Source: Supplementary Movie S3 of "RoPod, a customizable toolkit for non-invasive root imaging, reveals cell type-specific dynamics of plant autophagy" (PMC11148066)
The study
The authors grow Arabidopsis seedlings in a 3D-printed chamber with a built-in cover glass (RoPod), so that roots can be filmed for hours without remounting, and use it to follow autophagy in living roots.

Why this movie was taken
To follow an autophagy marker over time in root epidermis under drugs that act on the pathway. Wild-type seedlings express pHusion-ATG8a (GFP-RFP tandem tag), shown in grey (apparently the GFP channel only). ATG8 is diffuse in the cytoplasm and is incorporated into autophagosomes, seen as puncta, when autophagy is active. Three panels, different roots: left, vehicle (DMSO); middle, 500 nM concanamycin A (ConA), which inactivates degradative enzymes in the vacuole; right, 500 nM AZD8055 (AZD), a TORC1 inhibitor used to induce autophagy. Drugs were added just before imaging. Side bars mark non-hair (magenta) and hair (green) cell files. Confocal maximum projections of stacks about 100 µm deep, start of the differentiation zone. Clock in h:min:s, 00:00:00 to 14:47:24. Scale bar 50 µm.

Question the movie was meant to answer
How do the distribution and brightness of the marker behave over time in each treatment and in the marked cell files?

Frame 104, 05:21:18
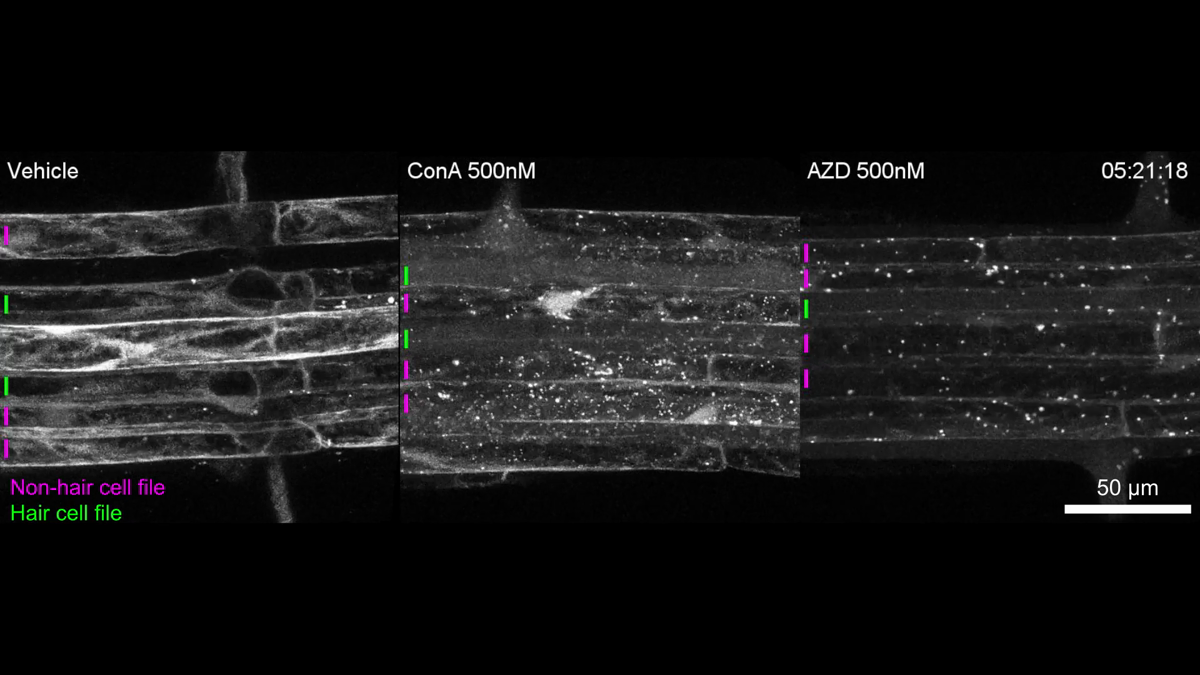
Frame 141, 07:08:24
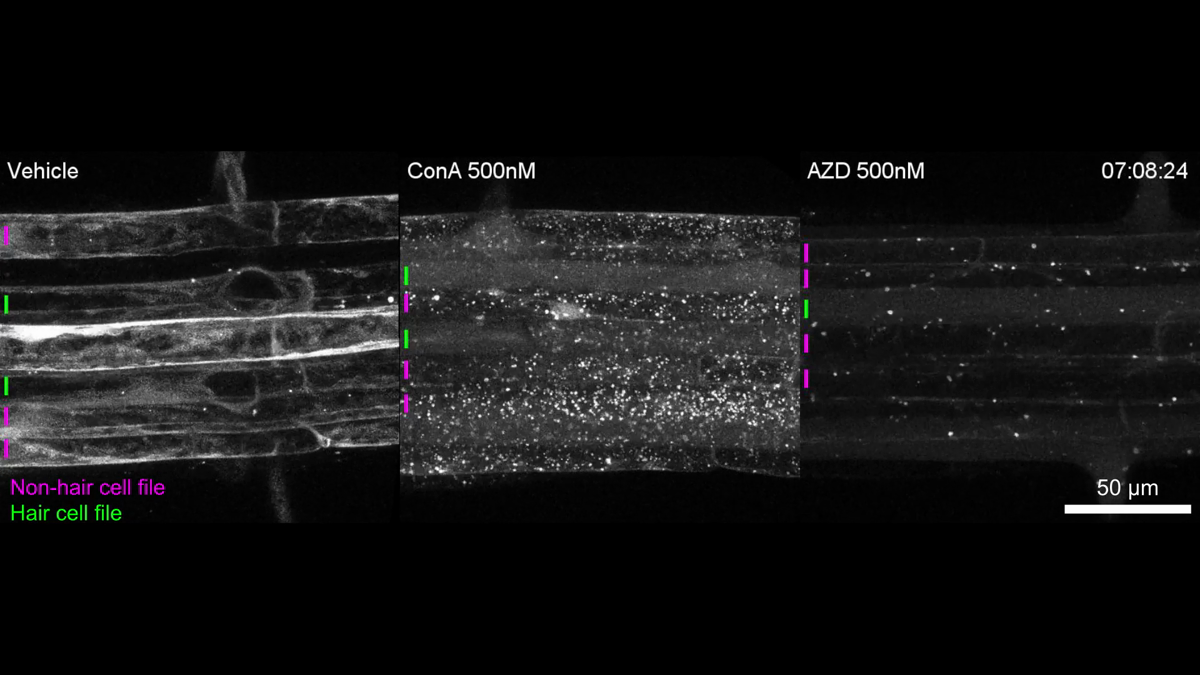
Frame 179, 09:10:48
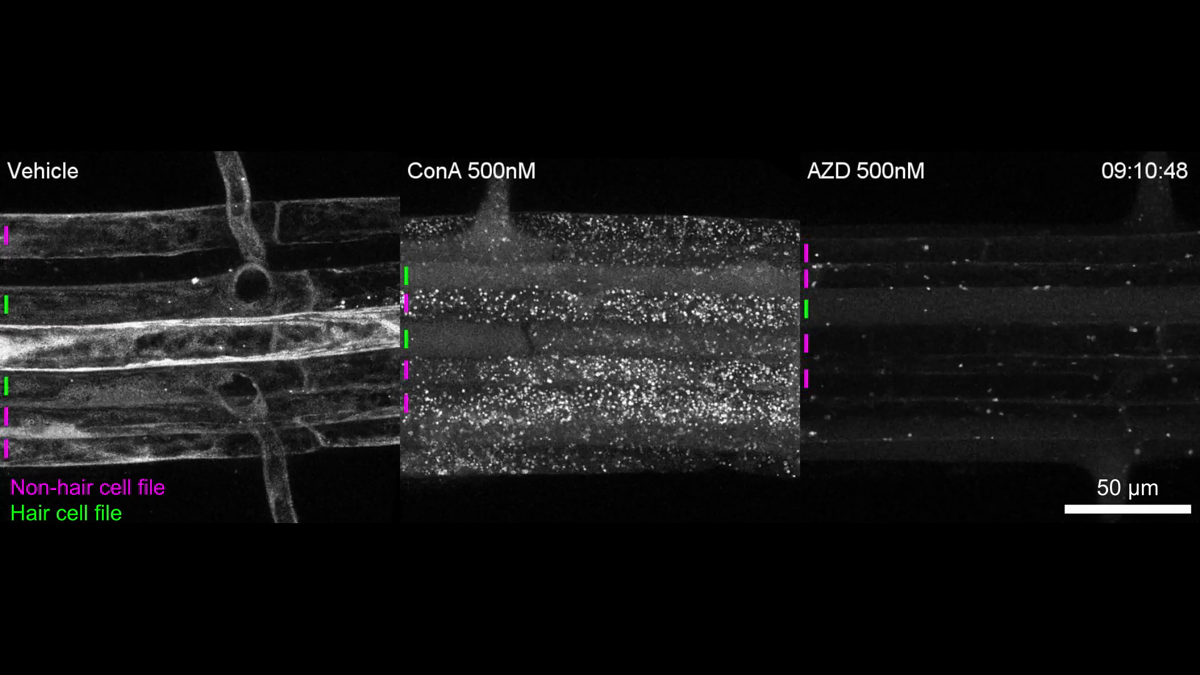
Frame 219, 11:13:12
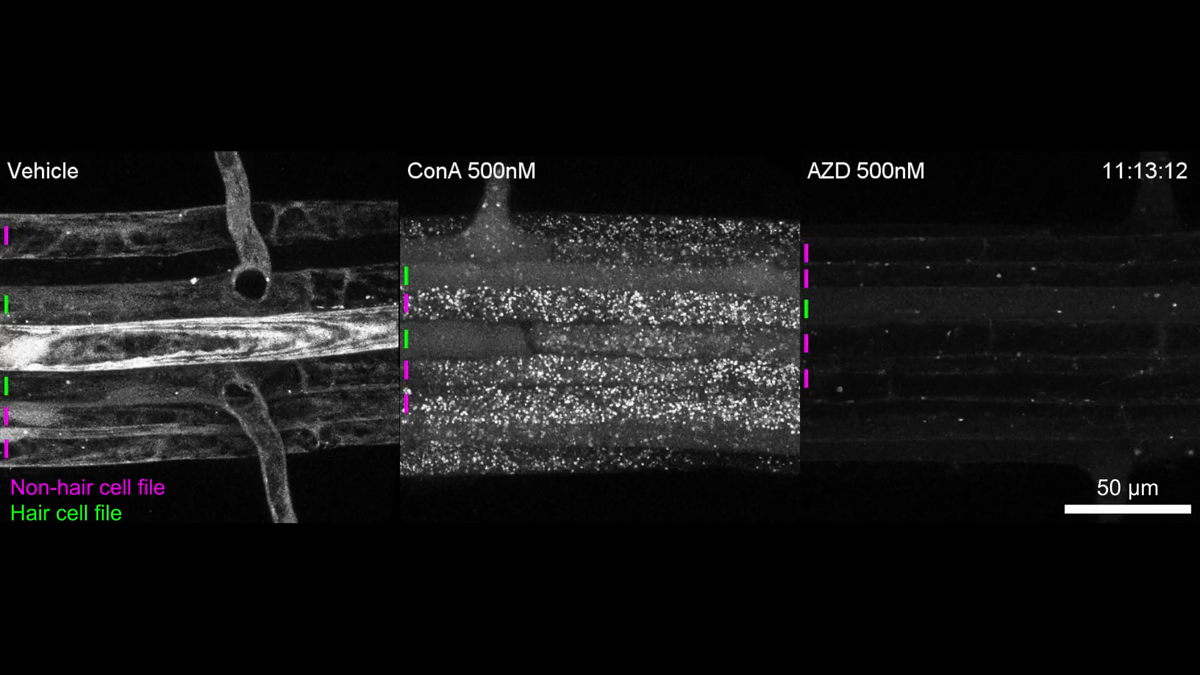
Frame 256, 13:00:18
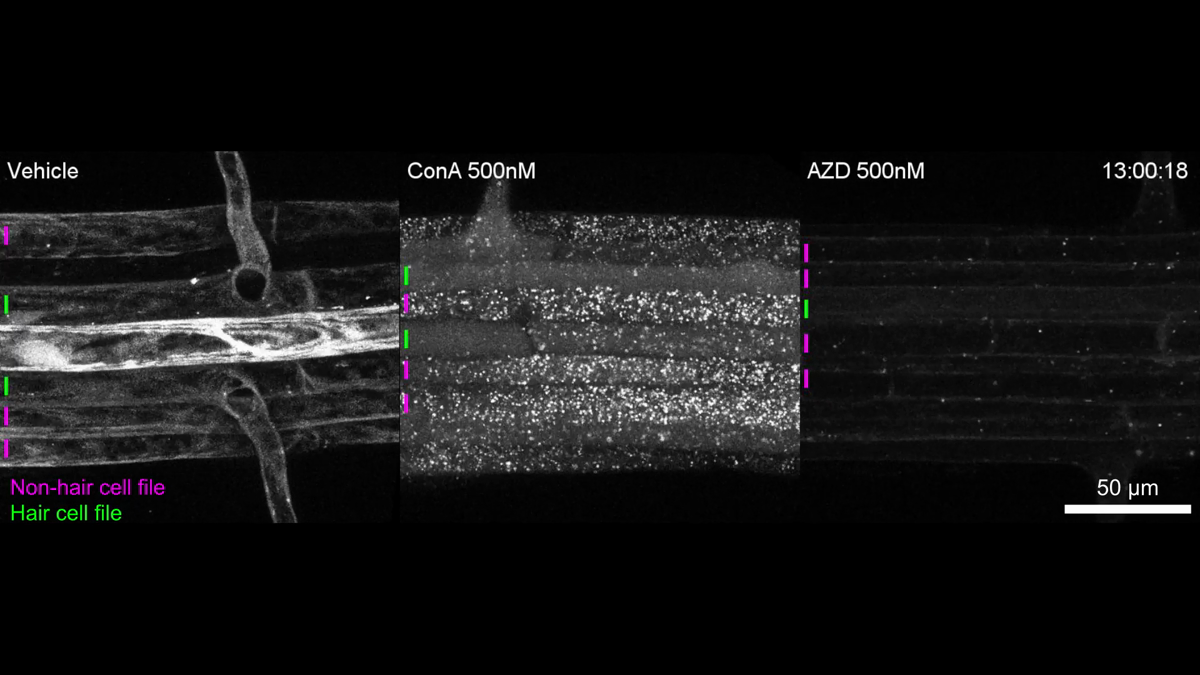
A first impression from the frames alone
Hair and non-hair cells diverge strongly in stored autophagic cargo under the same vacuolar block. Frames: from about 04:35 ATG8a puncta crowd the non-hair files, while the upper marked hair file and most of the second become smooth and hazy; the banding follows file borders and lasts to the end. Established: ConA blocks the V-ATPase, so delivered bodies should persist in any vacuole. Inference: the cell types differ in delivery, in residual vacuolar hydrolysis, or in how long bodies stay intact. The background predicts accumulation, not a file-specific form of it.

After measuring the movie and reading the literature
Hair and non-hair cells store autophagic cargo differently
When the vacuole of root cells is disabled by a drug, non-hair cells fill with bright recycled packages while neighbouring hair cells mostly show an even glow; the authors already counted and published this difference, but did not discuss the glow.

What cannot be tested here comes first: no body can be followed to dissolution at 15 min sampling in a GFP-only maximum projection, no other movie carries the marker, and this is one root. The cause of the difference is therefore inference.

Concanamycin A lets autophagic bodies persist in the plant vacuole. The first reader saw them crowd non-hair files while hair files turned smooth and hazy. The divergence is real: 3 of 3 marked non-hair files exceed 4 of 4 hair regions at 38 of 39 time points after 5 h. Late densities are 0.096-0.110 against 0.003-0.044 puncta per um2, and haze does not hide a similar population. Two limits apply. Crowding is not yet present at 04:35, and only 3 of 4 hair regions become smooth.

It is also the source paper's title finding. Fig. 5a is this root; Fig. 5b plots the early hair lead, hair plateau and later non-hair rise, absent in atg5/7. Fig. S1 gives replicates, and Fig. S2 counts whole cells, about 12-fold denser in non-hair cells. A 2026 paper reports higher flux in hair-forming cells at 1-2 h ConA and its loss in fate mutants. It fits the early phase and does the reader's proposed genetic test at short times.

What is left is the glow, uncommented in the text I searched. Measured away from puncta, haze rises by 7-11 grey levels between 3-4 and 6-7 h in 4 of 4 hair regions and by -2 to +3 in 3 of 3 non-hair files. It fills lumens either side of a dark end wall, a hair cell in Fig. S2b is similarly diffuse, and the atg5/7 ConA image has dark vacuoles. One reading is that hair vacuoles still open bodies, so counts understate delivery; plant phospholipases that do this are known, with effects visible under ConA.

Four measurements count against that reading. The hair cell that keeps its puncta gains as much haze. Step changes in haze and texture are not linked. In the second hair file's smooth cell, the lost bright structure is too small to supply the glow, so continued delivery or another source is needed. Non-hair files end about as hazy, though on few usable pixels. I lower it to 22%. Lower sustained autophagy in hair cells, the authors' view, is more likely, though not proven.

Single optical sections, the RFP channel and a free-GFP assay by cell type would decide. Verdict: sound observation, already published; one modest uncommented detail.

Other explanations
1) Bodies dissolve in hair vacuoles despite ConA, freeing GFP (about 22% as major contributor). For: haze rises early in 4 of 4 hair regions and 0 of 3 non-hair files; lumens glow either side of a dark end wall; Fig. S2b hair cell is diffuse green along its vacuole marker. Against: H2R gains as much haze as H2L while keeping its puncta; step-by-step haze gain does not track texture loss (r = -0.17 and +0.33); in H2L the lost bright structures (about 5.6 grey levels per pixel, strands included) fall short of the haze gain (11 by 6-7 h, 25 by the end); non-hair files end about as hazy. No body was seen to dissolve.
2) Different ConA sensitivity or vacuolar pH (about 15%): raised by the authors, who know of no evidence; not measured here.
3) Dilution in larger hair cells: mostly excluded by their per-cell count.
4) Projection, focus or masking: below 5% (a check and Fig. S2).
5) Vacuole collapse or death: about 5%; no viability dye.
6) Autofluorescence as haze: the atg5/7 ConA image has dark vacuoles, one root only.

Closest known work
Nearest: PMC11148066 (source; opened): same root and same result, with replicates and mutants. Left over: only the earlier rise of diffuse signal in hair regions, seen in one root.
PMC13197226 (Nat Plants 2026; opened by passages): trichoblasts have higher flux than atrichoblasts at 2 h ConA or about 1 h with salt, and cell-fate mutants lose the difference. Same cell types; agrees with the source's early phase; no long ConA course found in the passages read. It cites the source and already does the reader's fate-mutant test at short times.
PMC13377104 (Nat Commun 2026; opened by passages): LCAT3/LCAT4 phospholipases hydrolyse autophagic bodies; the double mutant has more bodies than WT even with ConA, consistent with lysis under ConA. Diffuse lumen signal there is LCAT3-GFP, also present in atg5, not ATG8. No hair/non-hair comparison found.
PMC7139740 (review; opened by passages): ConA slows body breakdown; no cell-type comparison in passages read.

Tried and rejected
Haze masking puncta: rejected. Synthetic spike-in: insensitive, discarded; it recovered little even at the brightest setting in hair regions. Frame-to-frame texture correlation: near zero in all files, punctate ones included, so uninformative. Coincidence of puncta loss and haze gain: levels anticorrelate (r -0.87, -0.67), but step changes do not (-0.17, +0.33), so shared trend only. Haze as a hair-only end state: rejected. Early hair lead in this root: not claimed, strands contaminate early counts. Reported AZD file difference: not reproduced clearly in this one root by my counter. Duplicate frames collapsed; saturation negligible. Vacuolar pH difference between cell types: one search, nothing direct.

